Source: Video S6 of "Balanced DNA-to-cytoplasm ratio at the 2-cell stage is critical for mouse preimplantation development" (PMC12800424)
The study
The authors change genome content and cell size in parthenogenetic mouse embryos (activated oocytes, no sperm) to vary the DNA-to-cytoplasm (D/C) ratio, and follow development and cell division.

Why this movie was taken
It tests lowering the ratio late in the 1-cell stage. Diploid embryos were held in late G2 of the first cell cycle with a CDK1 inhibitor, one of the two pronuclei was removed 13-15 h after activation, and the inhibitor was washed out. This leaves a haploid genome in a normal-sized cell, relative D/C ratio 0.5 ("1G2-D/C0.5"). Two such embryos are shown, one per row; row labels are the authors' classification. Left: bright field, a single slice near the middle. Right: histone H2B-EGFP (white), marking chromosomes and nuclei, a projection of confocal sections. The clock shows hours:minutes after activation, 31:55 to 61:40; 120 frames, about 15 min apart. Scale bar 20 µm.

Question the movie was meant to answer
In embryos whose D/C ratio was halved late in the 1-cell stage, how do the chromosomes and the cells behave at the second mitosis and afterwards?

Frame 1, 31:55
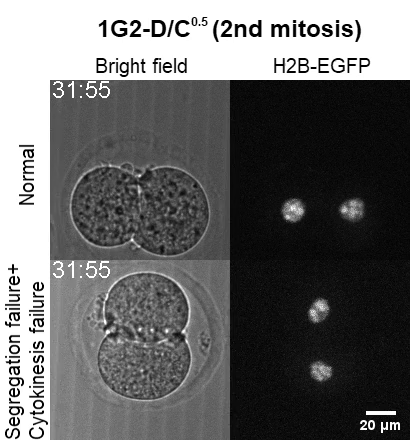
Each embryo is a two-cell mouse parthenote inside its zona pellucida, with a haploid genome working in cytoplasm sized for a diploid one. Removing one pronucleus in late G2 took away half the DNA after replication, so the first mitosis should have given each blastomere about 20 chromosomes, to be copied again before the second.

Normally, each blastomere replicates its DNA, spends a long G2 while embryonic transcription rises, then enters mitosis. Early mouse embryos build spindles without centrioles, relying on dispersed microtubule-organising centres and signals from the chromatin. Sister chromatids separate, and the spindle midzone helps direct the cleavage furrow between them. The experiment asks whether too little DNA for the cytoplasm disturbs these steps; less chromatin-derived signal is one possible route, but the movie does not measure it.

Both embryos are now in interphase. The first cleavage has left two similar-sized blastomeres, each with a single compact nucleus and no obvious micronuclei, so the first division appears to have partitioned chromatin cleanly at this resolution. H2B-EGFP is uneven, with bright patches that are probably heterochromatin and dim areas that probably mark nucleolar precursor bodies; no condensed chromosomes are visible. Nothing in the nuclei yet clearly predicts the authors' different row labels.

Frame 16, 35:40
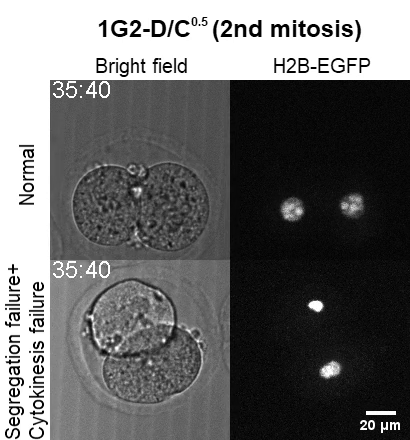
The lower embryo enters its second mitosis, and one blastomere begins to divide but cannot carry it through. In its lower blastomere H2B-EGFP has condensed by 33:25 and forms scattered chromosomes by 33:40, indicating CDK1-driven mitotic entry; the sister follows at 33:55. By 34:40, about 75 minutes after entry, the lower cell's chromatin has split into two compact masses only about 11 µm apart. These then draw closer, to about 9 µm by 34:55, and by 35:40 form one bilobed, less condensed body in projection. From 34:40 to 35:10 the cell bulges and a shallow, one-sided notch faces the gap between the masses, but it does not cut inward. The cell therefore seems to have entered anaphase and started a weak furrow, then left mitosis with its chromatin side by side, although an axis turned toward the viewer could hide some distance. A weak or short spindle, giving too little anaphase elongation and a poor midzone, is one possible cause.

The sister's chromosomes stay dispersed until 35:10, then gather into a single dense clump by 35:25. This could be late alignment or chromatin collapsing without separation.

The upper embryo remains in interphase, so embryos with the same treatment differ in timing.

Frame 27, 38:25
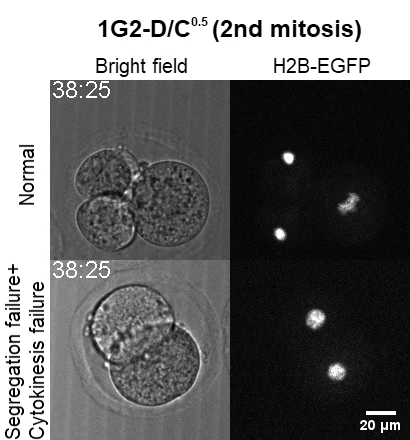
The upper embryo's first-dividing blastomere completes a full division. Its chromatin condenses by 37:25, is scattered at 37:40 and more compact at 37:55. By 38:10 two compact masses lie about 40 µm apart in separate daughters, reaching about 50 µm by 38:25, so sister separation and most of furrowing took about 15 minutes, and entry to separation about 45. That entry is still some 5.5 hours later than in the study's filmed diploid. Its sister lags by roughly 30 min: its chromatin clumps at 37:55, then spreads into an irregular band by 38:25, probably prometaphase chromosomes not yet fully aligned.

The lower embryo has left mitosis without dividing. The sister's dense clump rounds up by 36:10, then swells and dims into one patchy nucleus, favouring collapse over late alignment. The bilobed chromatin likewise becomes a single round nucleus in projection, the shallow notch flattens, and both cells remain uncleaved. Each has probably kept all its replicated chromosomes, making it diploid and, by inference, restoring the D/C ratio. Mitotic exit thus went ahead despite failed partitioning; checkpoint slippage or anaphase without effective spindle elongation could explain this. Halved DNA therefore permits normal division but does not guarantee it.

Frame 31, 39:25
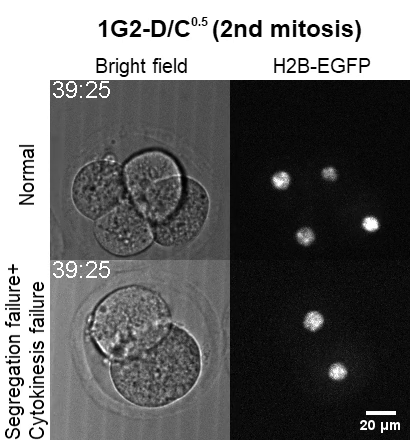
The upper embryo's second blastomere now divides too, so both cells have segregated their chromatin and cleaved, giving four blastomeres. Its chromatin goes from an irregular band to two compact masses about 39 µm apart by 38:40, while the cell is still round. By 38:55 the masses are about 50 µm apart in separate daughters. Wide anaphase separation therefore precedes visible furrowing, as expected if the elongating spindle helps position the furrow. Such rapid separation suggests the earlier band was metaphase, or nearly so, rather than early prometaphase.

At 38:40 a faint speck trails one mass, probably a lagging chromosome or fragment. It is not distinguishable afterwards, so it may have rejoined the mass. That daughter's nucleus remains dimmer than its sister's; depth or unequal segregation could explain this.

All four nuclei decondense as the cells return to interphase, the older pair first. The lower embryo stays at two cells with intact interphase nuclei, showing no delayed cytokinesis.

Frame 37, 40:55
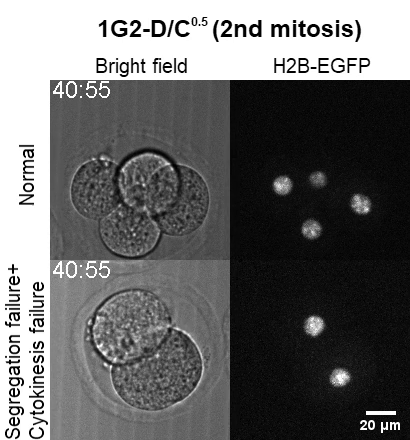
The four-cell embryo is settling into interphase after its second mitosis. The brightest daughter nucleus, from the later division, was still compact at 39:25. It swells into a larger, patchy nucleus within about 30 min, as expected when CDK1 activity falls, chromatin decondenses and the nuclear envelope re-forms. That nucleus also moves from near the cell's outer edge to its middle, probably positioned by the cytoskeleton after the spindle disassembles. The angular daughter next to it rounds up, and the blastomeres shift slightly, as freshly cleaved, weakly adhering cells commonly do.

The dim nucleus remains dim and somewhat smaller but takes on a regular outline, and no micronucleus is visible. Its cell lies out of the focal plane of its neighbours, which favours depth as a cause, though minor chromosome loss remains possible.

The undivided embryo shows no visible change: each blastomere keeps one rounded nucleus without a furrow, about five hours after its failed mitosis. This further supports stable mitotic exit rather than delayed division.

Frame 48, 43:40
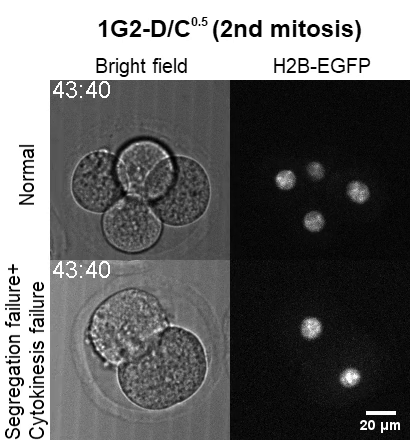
Both embryos remain in interphase, with no new chromosome condensation, furrow or micronucleus. About four to five hours after their divisions, the four blastomeres each keep one round, patchy nucleus. In normal mouse embryos G1 is very short at this stage, so they are probably replicating DNA or just past it, although H2B-EGFP cannot confirm this. The dim nucleus stays dim even as the cells shift slightly, so depth and minor chromosome loss remain unresolved.

The undivided embryo keeps one nucleus per large blastomere about eight hours after failed mitosis, so its mitotic exit has been stable. Its lower nucleus moves mostly with its cell, as the two blastomeres settle against each other. These nuclei look brighter than those of the four-cell embryo but are not clearly larger. That fits retention of both chromatid sets, yet reporter level and depth also affect brightness, so it does not prove diploidy. Whether these cells can attempt another mitosis is still open.

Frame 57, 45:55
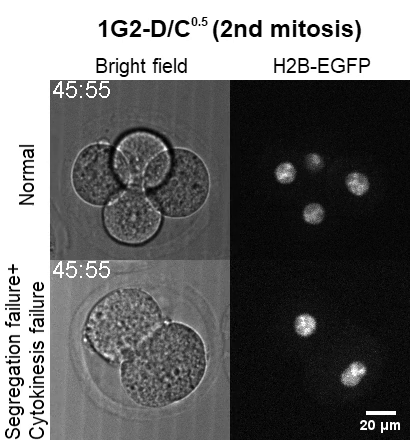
The undivided embryo's lower blastomere may hold two interphase nuclei rather than one. Its compact, bright-centred nucleus gradually lengthens from about 44:25 and is clearly two-lobed by 45:55, with a rounded, patchy lobe beside a brighter one. Chromatin stays decondensed and no furrow forms, so this is not a new mitosis. The likeliest reading is two abutting nuclei, previously stacked in depth, turning into view as the cytoskeleton or small cell movements shift them; one nucleus becoming lobed is the alternative.

This weakens my earlier inference that the separated chromatin rejoined: the two masses seen at 34:55 may each have built a nucleus, their separation too short, or too foreshortened, to tell. That cell would then mainly have failed cytokinesis, while its sister, still with one round nucleus, failed segregation as well. Either way, both sets probably remain in one cytoplasm.

The four-cell embryo stays in interphase, its dim nucleus unchanged.

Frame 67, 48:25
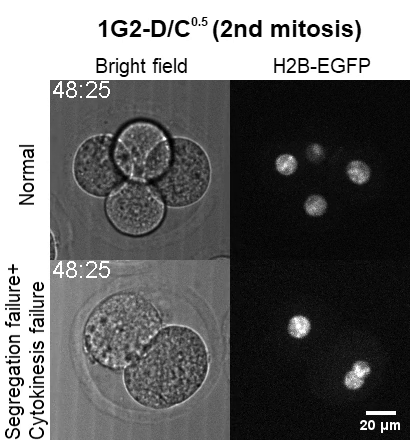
The undivided embryo's lower blastomere now looks binucleate. Its paired lobes have separated into two rounded, patchy bodies, about 13 and 10-12 µm wide, with a clear waist and centres about 10 µm apart. Both stay decondensed while the waist deepens over two and a half hours, too slowly for anaphase, so two interphase nuclei are probably sliding or turning apart in shared cytoplasm. This strengthens the case that each separated chromatin mass built its own envelope, although the lobes still overlap in projection and a bridge between them cannot be excluded. The slightly unequal lobes could reflect uneven segregation or viewing angle.

The sister blastomere keeps one round nucleus, as expected if its chromatids never parted. Neither cell has re-entered mitosis nearly 13 hours after exit.

The four-cell embryo also remains in interphase, about 9.5-10 hours after its divisions. The study's filmed diploid spent only about 5.5 hours between separating its chromosomes and entering the next mitosis, so this embryo may be slow, although one control embryo cannot settle it.

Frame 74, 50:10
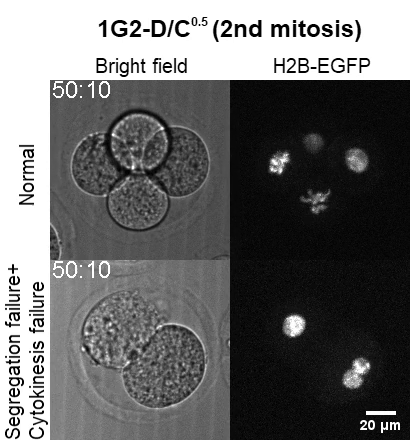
The four-cell embryo begins its third mitosis, with two blastomeres entering almost together. Both are daughters of the division at 38:10, so they enter about 11.5-12 hours after separating, roughly twice the interval in the study's filmed diploid; this embryo's cycle is probably long. At 49:40 one nucleus shows chromatin condensing around its rim, as in prophase. By 49:55 both nuclei have lost their round outlines, so their envelopes have probably broken down. One cell's chromatin first contracts into a dense clump, then spreads into separate arms by 50:10. That order resembles the clumping before the earlier successful division, and probably reflects chromosomes gathering at envelope breakdown before spindle microtubules spread them in prometaphase. Clumping alone therefore does not signal failure. The other two nuclei, including the dim one, remain in interphase.

The undivided embryo has not re-entered mitosis about 14 hours after exit, so it now lags although it entered its second mitosis first. A checkpoint response or ordinary variation could explain this. The deeper waist between its paired bodies further supports two nuclei.

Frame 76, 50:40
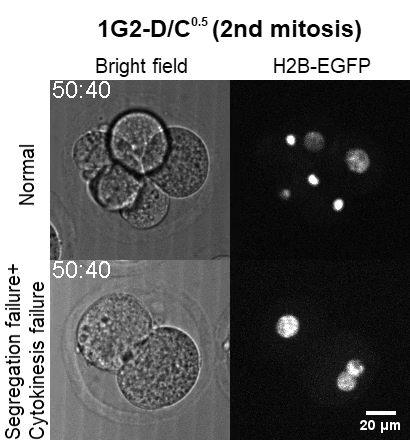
Two blastomeres of the four-cell embryo complete chromosome segregation in their third mitosis, and the embryo is probably becoming six-celled. At 50:25 one cell's chromatin forms two neighbouring masses about 11 µm apart, as in early anaphase, while the other's arms have drawn into a compact but uneven cluster, probably near metaphase. Fifteen minutes later four small, dense masses stand apart and new clefts divide the cytoplasm, so anaphase and furrowing took about 15-30 minutes. The daughters overlap, so their pairing is uncertain, but either pairing gives sisters roughly 23-36 µm apart. A gap of about 11 µm was the widest the failed embryo reached; here the masses keep separating, probably driven by spindle elongation.

One mass is much fainter, probably because it lies deeper, although unequal segregation is possible. The other two nuclei stay in interphase, so this division is asynchronous.

The undivided embryo remains in interphase, with no new condensation or furrow.

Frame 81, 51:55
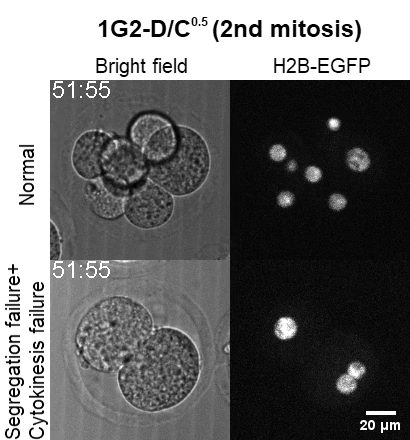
The upper embryo's third blastomere, the one with the long-dim nucleus, now divides, giving seven cells. Its chromatin condenses around the nuclear rim at 50:55, gathers into an irregular clump by 51:10, and forms a broader cluster at 51:25. By 51:40 two compact masses lie about 45 µm apart and a new cleft separates the daughters, so anaphase and most of furrowing fit within about 15 minutes. One daughter mass is as bright as its neighbours, which favours depth over major chromosome loss as the reason the parent looked dim.

The four earlier daughters leave mitosis: their chromatin swells into round, patchy nuclei, as expected when CDK1 activity falls and envelopes re-form. The faint one brightens to match the others as the cells rearrange, again pointing to depth. The fourth blastomere remains undivided in interphase.

The lower embryo shows no mitotic entry or furrow, about 16 hours after exit; its paired nuclei remain decondensed.

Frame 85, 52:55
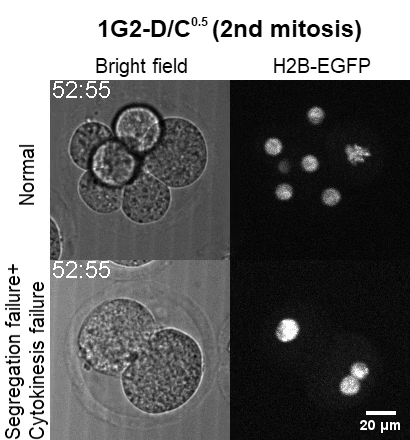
The upper embryo's last undivided blastomere now enters its third mitosis, almost three hours after the first of the four. Its chromatin thickens into patches and strands within a round outline until 52:25, as in prophase. By 52:40 the outline has gone and short arms project from an irregular cluster, so the envelope has probably broken down and spindle microtubules are capturing chromosomes. At 52:55 the cluster remains ragged, consistent with prometaphase, and the cell is uncleaved. Mouse blastomeres cycle asynchronously, but the study's filmed diploid brought all four cells into this mitosis within about 45 minutes, so the spread here is wide. In fertilised mouse embryos, marked asynchrony at this step goes with delayed compaction and later loss (PMC9174281).

The latest daughters leave mitosis: the bright mass swells and dims into a round nucleus by 52:40. The other faint nucleus also expands but stays far dimmer than its neighbours; depth could explain this, but unequal segregation remains possible.

In the lower embryo, the single nucleus becomes brighter and slightly oval. This continues a slow rise since about 44 hours, so accumulating reporter explains it better than early condensation, and no separate chromosomes appear. The paired nuclei stay in interphase.

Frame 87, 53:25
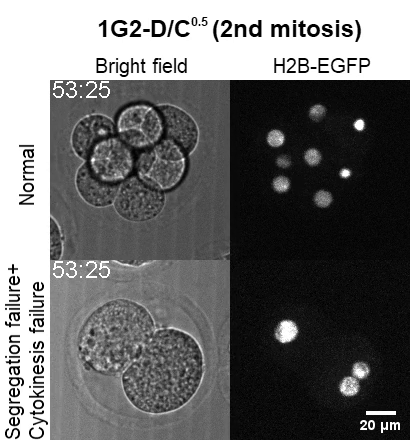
The upper embryo's last undivided blastomere segregates its chromosomes and cleaves, completing the third round of division and giving eight cells, each with its own chromatin mass. The ragged cluster becomes two dense masses about 32 µm apart by 53:10, while the cell is elongated and only beginning to divide. By 53:25 the masses are scarcely farther apart, yet the daughters are distinct. Chromosome separation therefore finishes before cleavage, as expected if the spindle midzone directs actomyosin contraction. The earlier cluster was probably closer to metaphase than I suggested. One mass tapers toward its sister at 53:10, probably trailing chromosome arms, then becomes compact, with no visible bridge or fragment. It looks smaller than its sister, but depth could contribute.

The lower embryo remains in interphase almost 18 hours after its failed mitosis. Its single nucleus regains a rounder, patchy form without separate chromosomes, weakening the early-condensation reading. The paired nuclei do not visibly change.

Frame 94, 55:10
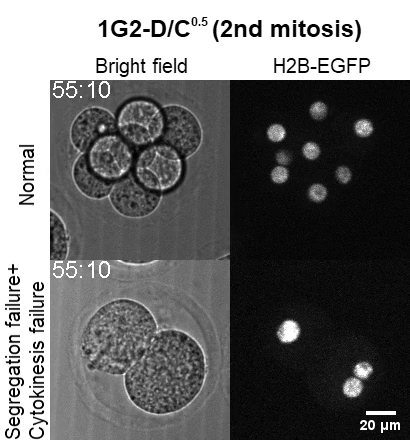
The upper embryo's last two daughters leave mitosis, so all eight blastomeres are now in interphase, each with one nucleus. Their dense chromatin masses start swelling by 53:40 and become round, patchy nuclei by about 54:25, widening from roughly 7-8 to 11-13 µm. H2B-EGFP dims as the chromatin spreads through a larger volume, as expected when CDK1 activity falls and envelopes re-form. One sister stays smaller and dimmer; depth or slight unequal segregation could explain this, but no micronucleus is visible. The blastomeres remain rounded with distinct boundaries, so compaction, which normally begins later in the eight-cell stage, has not visibly started.

The lower embryo stays uncleaved and in interphase about 19.5 hours after mitotic exit. Its single nucleus is about 15 µm wide and the paired nuclei about 14 and 12 µm, which fits both chromatid sets sharing one envelope in one cell but being split between two in the other. These nuclei have slowly enlarged and gained H2B-EGFP since about 44 hours. The cells are therefore probably still making and importing the histone while their division cycle stands still, rather than dying; no separate chromosomes appear.

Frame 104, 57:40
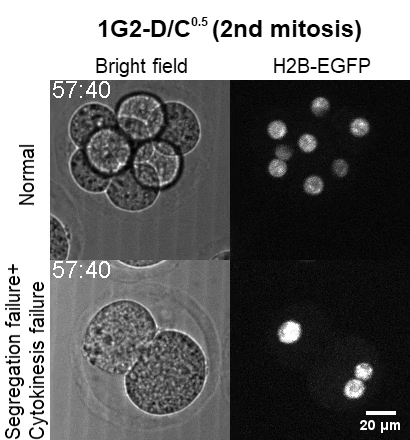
The upper embryo stays in interphase throughout, now about 4-7 hours after its third-round divisions. All eight blastomeres keep one round, patchy nucleus, with no condensation or micronucleus; the two dimmest remain dim, so depth and unequal segregation are still unresolved. The cells remain spherical with sharp boundaries. Compaction, driven by E-cadherin adhesion and cortical tension, has therefore not visibly begun. The study's filmed diploid had smoothed its outline about two hours after reaching eight cells, so compaction is probably late here; a half-sized haploid with its ratio restored also stayed lobed for hours, so haploidy itself may contribute.

The lower embryo also shows no mitotic entry or furrow, about 22 hours after its failed mitosis and roughly twice the upper embryo's last cycle. That makes ordinary timing variation less likely and a prolonged delay or arrest more so. Both blastomeres are affected, whether mononucleate or apparently binucleate, so nuclear arrangement alone is a poor explanation. In other work, tetraploid mouse embryos keep cycling without a ploidy checkpoint (PMC6811537), so doubled chromosomes alone may not suffice either; DNA damage or a shared defect of this embryo is possible, but not measured here.

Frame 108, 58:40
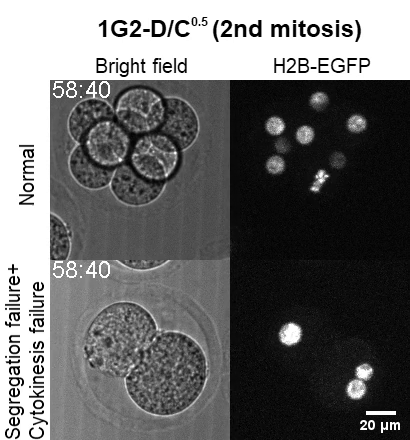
One of the upper embryo's eight blastomeres enters its fourth mitosis, the first to do so. Its nucleus is still round and patchy at 58:10. Fifteen minutes later H2B-EGFP marks an irregular cluster of separate, bright chromosomes, so condensation and envelope breakdown were completed quickly as CDK1 activity rose. By 58:40 the chromosomes have gathered into a ragged band about 17 µm long, probably as spindle microtubules bring them toward a metaphase plate. They have not separated and the cell is uncleaved.

This cell descends from the first third-round divisions at 50:40, so its cycle lasted nearly 8 hours, against 11.5-12 for the previous one. That is close to the eight-cell stage of fertilised embryos, about 7 hours (PMC8096435), so the long cycle before it was not repeated. The other seven nuclei stay in interphase, and the cells remain uncompacted, so this blastomere enters mitosis before visible compaction, which in the study's filmed diploid came first.

The lower embryo shows no mitotic entry or furrow about 23 hours after its failed mitosis, further favouring arrest or prolonged delay.

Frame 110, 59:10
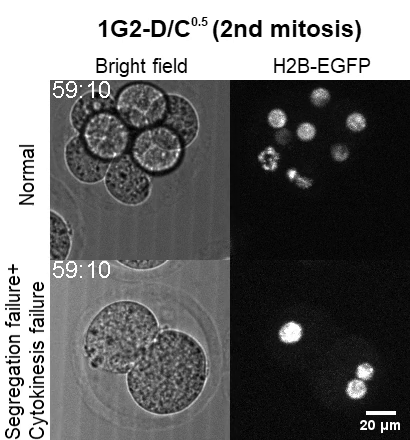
A second blastomere of the eight-cell embryo enters its fourth mitosis, about half an hour after the first. Its nucleus is round at 58:40, breaks into dense irregular clumps by 58:55, and becomes a ring of chromosomes around a clear centre by 59:10. In other cells, prometaphase chromosomes often form such a belt around the growing spindle before congressing; a plate seen end-on could look similar.

The first blastomere's ragged band becomes a broader cluster, then a compact bright mass beside a fainter, spread one, roughly 9-10 µm apart. This could be early anaphase viewed obliquely, uneven segregation or incomplete alignment. The cell is uncleaved, so separation is not established.

One of the two dim nuclei brightens while still in interphase as the blastomeres shift, favouring depth over chromosome loss; the other stays dim.

The lower embryo does not visibly change, so its interphase delay continues about 23.5 hours after mitotic exit.

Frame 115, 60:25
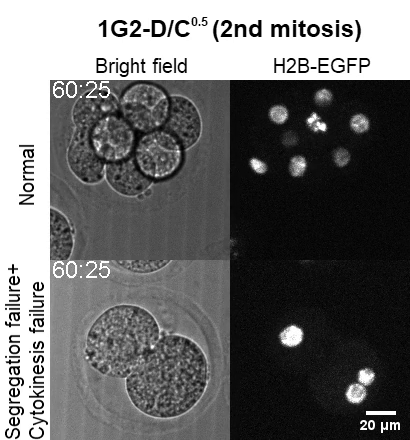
The upper embryo's first cell to enter its fourth mitosis now appears to exit without dividing, although its row is labelled normal for the second mitosis. By 59:40 its compact and spread chromatin has merged into one oval mass, so the pattern at 59:10 was probably not productive anaphase. By 60:25 that mass has swollen and dimmed into one patchy body about 12 by 15 µm, suggesting an envelope re-formed around unseparated chromatin. The cell bulges, then shows small blebs at its edge, but no separate daughter nucleus appears. Sisters stacked in depth remain possible.

The second cell may be following: its ring collapses into one compact mass by 59:55, which only begins to broaden by 60:25. A weak spindle or checkpoint slippage could explain both, but spindles are unlabelled. A third cell enters mitosis, its nucleus breaking into bright clumps by 60:10.

The lower embryo stays in interphase, nearly 25 hours after exit.

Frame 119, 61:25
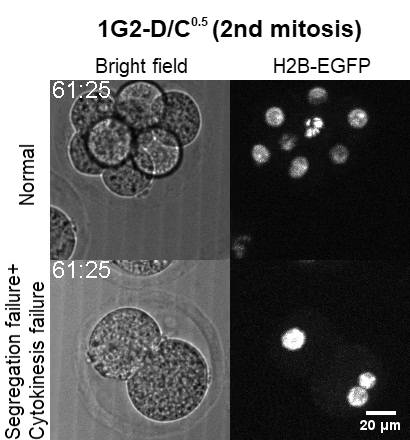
The upper embryo's second cell to enter its fourth mitosis now also appears to exit without segregating. Its compact mass broadens and dims into a single patchy, rounded nucleus by 61:25, and no sister nucleus appears. The first cell keeps one oval nucleus, so stacked sisters become less likely; the embryo still shows only eight chromatin bodies. Both cells have probably kept both chromatid sets and become diploid, so a normal second mitosis does not guarantee faithful later ones.

The third cell is held up in mitosis. Its chromosomes stay in rearranging clumps for about 75 minutes without forming a stable plate or separating, whereas earlier successful divisions took about 30-45 minutes from envelope loss to separation. One clump sits apart at 60:55, then is no longer distinct, as if chromosomes are poorly captured or aligned. Checkpoint signalling may prolong this stage, although in early mouse embryos it is not strong enough to enforce a firm arrest (PMC6811537). The very dim nucleus becomes brighter and coarsely patchy at 61:10, and its outline is ragged by 61:25, probably early condensation, though a depth shift could contribute.

The lower embryo remains in interphase, nearly 26 hours after exit.

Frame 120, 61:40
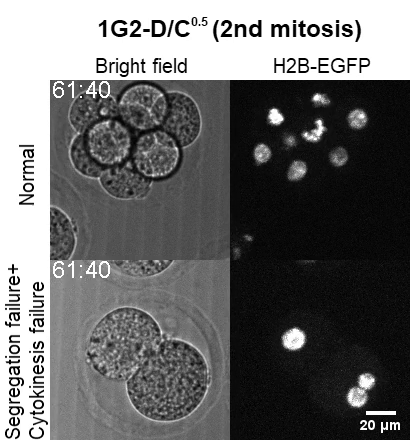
Two more blastomeres of the upper embryo enter their fourth mitosis, and a third probably joins them, making five or six of eight. Two nuclei were round at 61:25. By 61:40 one is a dense, knobbly clump and the other a smaller, irregular mass, so chromatin condensed and the envelopes probably broke down within about 15 minutes as CDK1 activity rose. The very dim nucleus has lost its ragged outline and drawn into a compact body about 8 µm wide, from about 10. That resembles the contraction seen at earlier entries, and its sister is the cell with the small irregular mass, so the pair are probably entering together; its faintness leaves this unsure.

The third cell's clumps join into a curved band 16-20 µm across, perhaps chromosomes starting to congress, but they remain unseparated about 90 minutes after entry. The two cells that exited earlier show no sister nuclei or new furrow.

The lower embryo stays in interphase, 26 hours after failing its second mitosis. In these two embryos, therefore, halving D/C late in the first cycle was compatible with a normal second mitosis or with failure and lasting delay. The upper embryo's later failures suggest risk persists beyond it, though without controls here the ratio cannot be singled out as the cause.

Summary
In early mouse blastomeres, CDK1 activity condenses the chromosomes, an acentriolar spindle separates the sister chromatids, and its midzone helps direct cleavage. Both embryos began as two-cell parthenotes with single interphase nuclei (31:55).

The lower embryo entered its second mitosis at about 33:25. One blastomere's chromatin split only about 11 µm (34:40) beside a shallow, abortive notch in the cell surface, then drew closer. The other's clumped without visibly separating (35:25). Both cells left mitosis uncleaved. One kept a single nucleus, while the other later looked binucleate (45:55-51:55). Neither re-entered mitosis by 61:40, although their nuclei slowly enlarged and gained H2B-EGFP.

The upper embryo entered at 37:25, separated its chromatin masses by about 50 µm and reached four cells by 38:55. Its third mitoses came 11.5-14 hours later and were staggered, giving eight cells by 53:25, each with one chromatin mass. Fourth mitoses began at about 58:25, before any visible compaction. Two blastomeres apparently exited without segregating (60:25, 61:25), a third was still unseparated after about 90 minutes, and two, probably three, more had just entered when the movie ended.

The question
The movie answers this partly. It shows two clear second-mitosis outcomes after the same treatment: complete segregation and cleavage (38:10-38:55), about 45 minutes after entry, or failed cleavage with segregation absent in one blastomere and at best short-range in the other (34:40-36:10), after 75-90 minutes. Afterwards, the successful embryo completed a third round (49:55-53:25) and then faltered in its fourth (59:10-61:40), while the failed embryo remained in interphase for about 26 hours.

Against the single diploid in another of the study's movies, which entered its second mitosis at 32:00 and its third about 5.5 hours after separating its chromosomes, even the embryo labelled normal was slow.

The movie cannot establish that the low D/C ratio caused the failures, or how often they occur. It has two selected embryos, no control of its own, and no spindle or ploidy marker. Nucleus removal, inhibitor exposure, haploidy and imaging could also contribute.

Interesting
1. The failed embryo's two blastomeres ended differently, one mononucleate and one apparently binucleate (51:55). Spindle elongation and midzone function may fail to different degrees in sister cells; the shallow notch suggests one cell briefly began a furrow. I am moderately sure; labelling microtubules, kinetochores, anillin and the nuclear envelope would test it.

2. That embryo then stopped cycling in both blastomeres, although ploidy had probably doubled. The lasting delay is clear, its cause is not. In other work, mouse embryos made tetraploid keep dividing (PMC6811537), and embryos that fail every cytokinesis still attempt cleavage every 10-20 hours (PMC8096435), so neither doubling nor failed cleavage explains it well. DNA damage, p53 activation or faulty genome activation are guesses; the rising reporter argues against general shutdown. Staining for γH2AX and p53, EdU and nascent-RNA labelling, and checkpoint inhibition could separate them.

3. Errors appeared in the fourth mitosis after two filmed rounds without visible failure. Cleavage shrinks the cells, so each haploid genome should then occupy less cytoplasm than at the second mitosis; low D/C at that moment seems a poor explanation. Haploid gene dosage, inherited damage or phototoxicity might contribute. I am fairly sure of the two exits, unsure of the cause. Haploid embryos with cytoplasm removed, compared with diploid and sparsely imaged controls, would test this.

